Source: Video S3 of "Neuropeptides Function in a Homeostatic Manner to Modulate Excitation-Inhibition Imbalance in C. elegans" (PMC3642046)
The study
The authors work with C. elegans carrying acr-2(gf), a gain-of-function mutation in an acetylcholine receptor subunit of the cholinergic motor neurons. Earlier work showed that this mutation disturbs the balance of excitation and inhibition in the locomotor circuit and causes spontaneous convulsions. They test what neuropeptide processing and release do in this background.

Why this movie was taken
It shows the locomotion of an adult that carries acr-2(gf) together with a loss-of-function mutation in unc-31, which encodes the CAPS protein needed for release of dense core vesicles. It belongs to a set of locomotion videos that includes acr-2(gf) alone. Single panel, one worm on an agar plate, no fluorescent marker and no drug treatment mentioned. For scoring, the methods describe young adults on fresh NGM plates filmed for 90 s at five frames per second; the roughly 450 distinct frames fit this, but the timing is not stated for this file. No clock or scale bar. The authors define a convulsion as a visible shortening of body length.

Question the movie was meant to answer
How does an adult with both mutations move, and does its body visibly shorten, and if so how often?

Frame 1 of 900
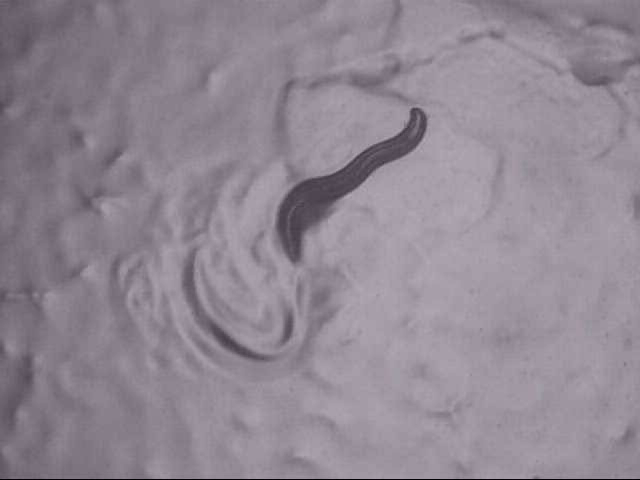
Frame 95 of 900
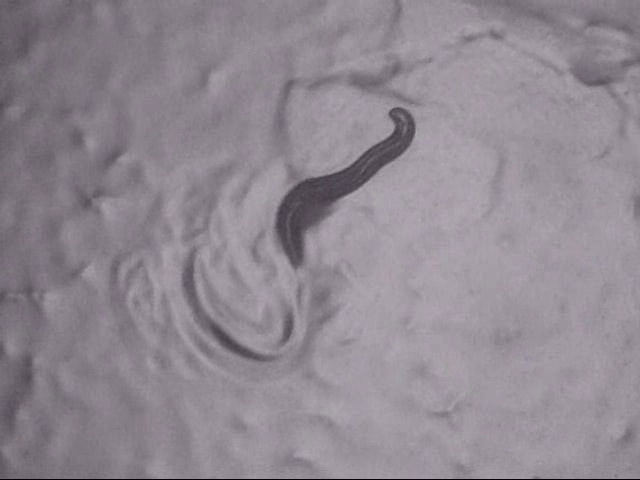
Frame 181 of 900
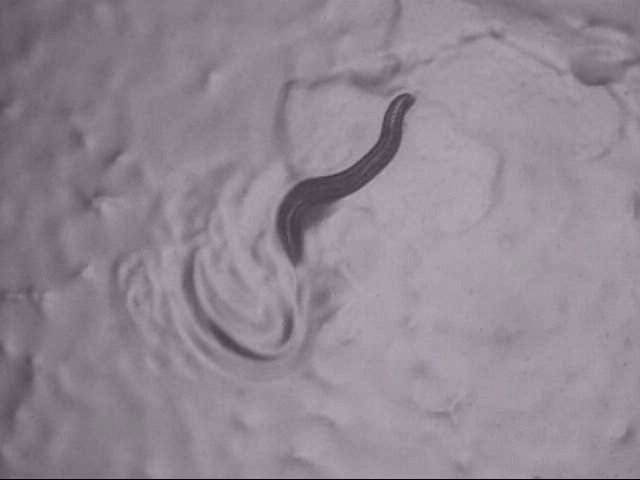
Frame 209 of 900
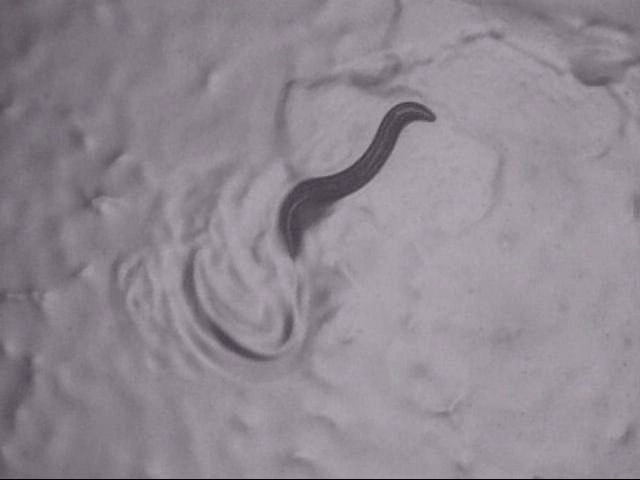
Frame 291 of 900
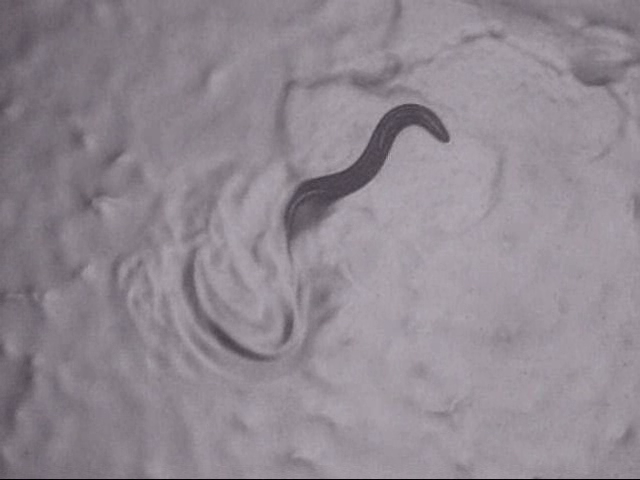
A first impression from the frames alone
No convulsion seen in a worm whose acr-2(gf) background should convulse; net loss of dense core vesicle release does not look like simple loss of a brake. Seen: in the frames examined, curved length and trunk width stay about constant, and whenever the tail draws in during creep the head advances too. Established: acr-2(gf) convulses from cholinergic overexcitation with weak inhibition, and earlier work gives about nine convulsions a minute. Inference: if neuropeptides only restrained excitation, removing CAPS should make convulsions more frequent. Seeing none suggests either that CAPS also supports a pro-convulsive signal, or that lower overall motor drive hides the imbalance. One worm gives no rate, and the contact sheets here sample only about every 25 frames.

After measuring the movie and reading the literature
Blocking peptide release quiets convulsions in mutant worms
One worm that should convulse, but that cannot release dense core vesicles normally, showed no clear whole-body shrink in its film (0 events, against 9 in a convulsing comparison worm), which is an extreme example of a reduced convulsion rate that the authors already plotted and explained.

What cannot be tested comes first: one film cannot show why this worm is quiet. The cause needs many worms per genotype, unc-31 alone and cell-specific rescue.

The acr-2(gf) mutation makes cholinergic motor neurons overactive, and worms shrink spontaneously, about nine times a minute in the original description. The first reader saw no shrink in sampled frames of a worm also lacking UNC-31/CAPS, and argued that dense core vesicles are not only a brake.

I measured every decoded frame, and ran the same measures on the egl-3(lf);acr-2(gf) film, where convulsions are plain. There I find nine events: the front moves back while the rear moves forward, and length falls by about 5-10%. In the single unc-31 worm, no event of 450 frames meets all these criteria. The separation is not perfect. Front drops reach 5.8 px at frame 609, trunk drops reach 3.0 px at 301, and head and tail briefly oppose each other at 177 and 665, all overlapping the weakest control events; arc length dips by up to 5.5%. When viewed, these are head bends, foreshortening or small head withdrawals, but I was not blind. So clear whole-body convulsions are absent; weak ones are not excluded.

The biology is already published with the film. Figure 1A, read by eye, shows a fall from about 8 to about 5.5 convulsions per minute with unc-31(e928), while egl-3 and sbt-1 mutations raise the rate. The text cites this video, calls the effect opposite to egl-3, and proposes unidentified excitatory neuropeptides or other pathways, noting that UNC-31 may affect fast transmission. The nearest follow-up finds that loss of ins-29, ins-25 and flp-12 partly lowers acr-2(gf) convulsions, and two 2025 papers report reduced evoked release without UNC-31. Both of the reader's alternatives are thus in print.

One caution remains. Suppression is partial: at the plotted mean about eight events would be expected in 90 s (my arithmetic, assuming that duration), so this worm overstates the group effect. Single films are poor guides to rate. The acr-2(gf)-alone worm could not be scored for length, and inspected frames show only a few withdrawals; in frames inspected of the flp-1;flp-18;acr-2 film I see mainly head bends, although that genotype's group rate is raised.

The first reader's observation and reasoning were sound, and recover a published result. Little is new.

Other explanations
1. Large events missed by sparse sampling. Against: all 450 decoded frames measured; same method finds 9 in S4, each lasting many samples. 0.05.
2. Weak events present. For: overlapping values at frames 25-31, 177, 301, 609 and 653-665. Against: no frame range meets all criteria; viewed frames show head bends or withdrawals. The paper's observers, scoring by eye, might have counted some. 0.3.
3. Lower motor drive hides the imbalance. For: slow creep; unc-31 literature. Against: nothing in the film separates it from missing excitatory peptides. 0.6 as a contributor.
4. Individual variation or choice of film. For: group mean about 5.5 per minute, not zero; S5 also looks quieter in inspected frames than its group rate suggests. 0.75, and compatible with the best explanation.
5. Peptide loss purely as loss of a brake. Contradicted at population level by Fig. 1A.

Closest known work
Nearest: PMC3642046 (source, opened): same film, genotype, direction of effect and both explanations; differs in giving a population mean above zero. Left as new: only that this one film shows 0 clear events.
PMC7272019 (opened by passages): restates unc-31 suppression of acr-2(gf) convulsions; loss of ins-29, ins-25 and flp-12 partly suppresses them.
PMC2787625 (opened by passages): acr-2(n2420) at 9±1 convulsions per minute; the passages returned do not mention unc-31.
PMC12088594 (opened by passages): unc-31 loss reduces evoked acetylcholine transmission and basal speed, with muscle compensation; the passages returned show no acr-2(gf) convulsion test.
PMC11838871 (opened by passages): unc-31 null reduces evoked release more at excitatory synapses; the passages returned show no convulsion test.

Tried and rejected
Plain threshold and skeleton length: too noisy in S3, failed on looped S1 and on S2. Zoomed version gave no output. Darker thresholds cut off the pale head. First S3 landmark was off the body, so a check is ignored for S3. First flow run cropped the head in S3, replaced by a check. Motion energy is not specific: S3 has 5 peaks above twice median, as S1 also does, and S4 has 9. An earlier wording, that sustained opposed motion is missing in S3, was too strong and is withdrawn: episodes of 3 and 4 samples exist. Candidates at frames 25, 93, 177, 277, 301, 497, 601, 653-665 and 681 were viewed and rejected by eye as whole-body shrinks; that judgement was not blind.

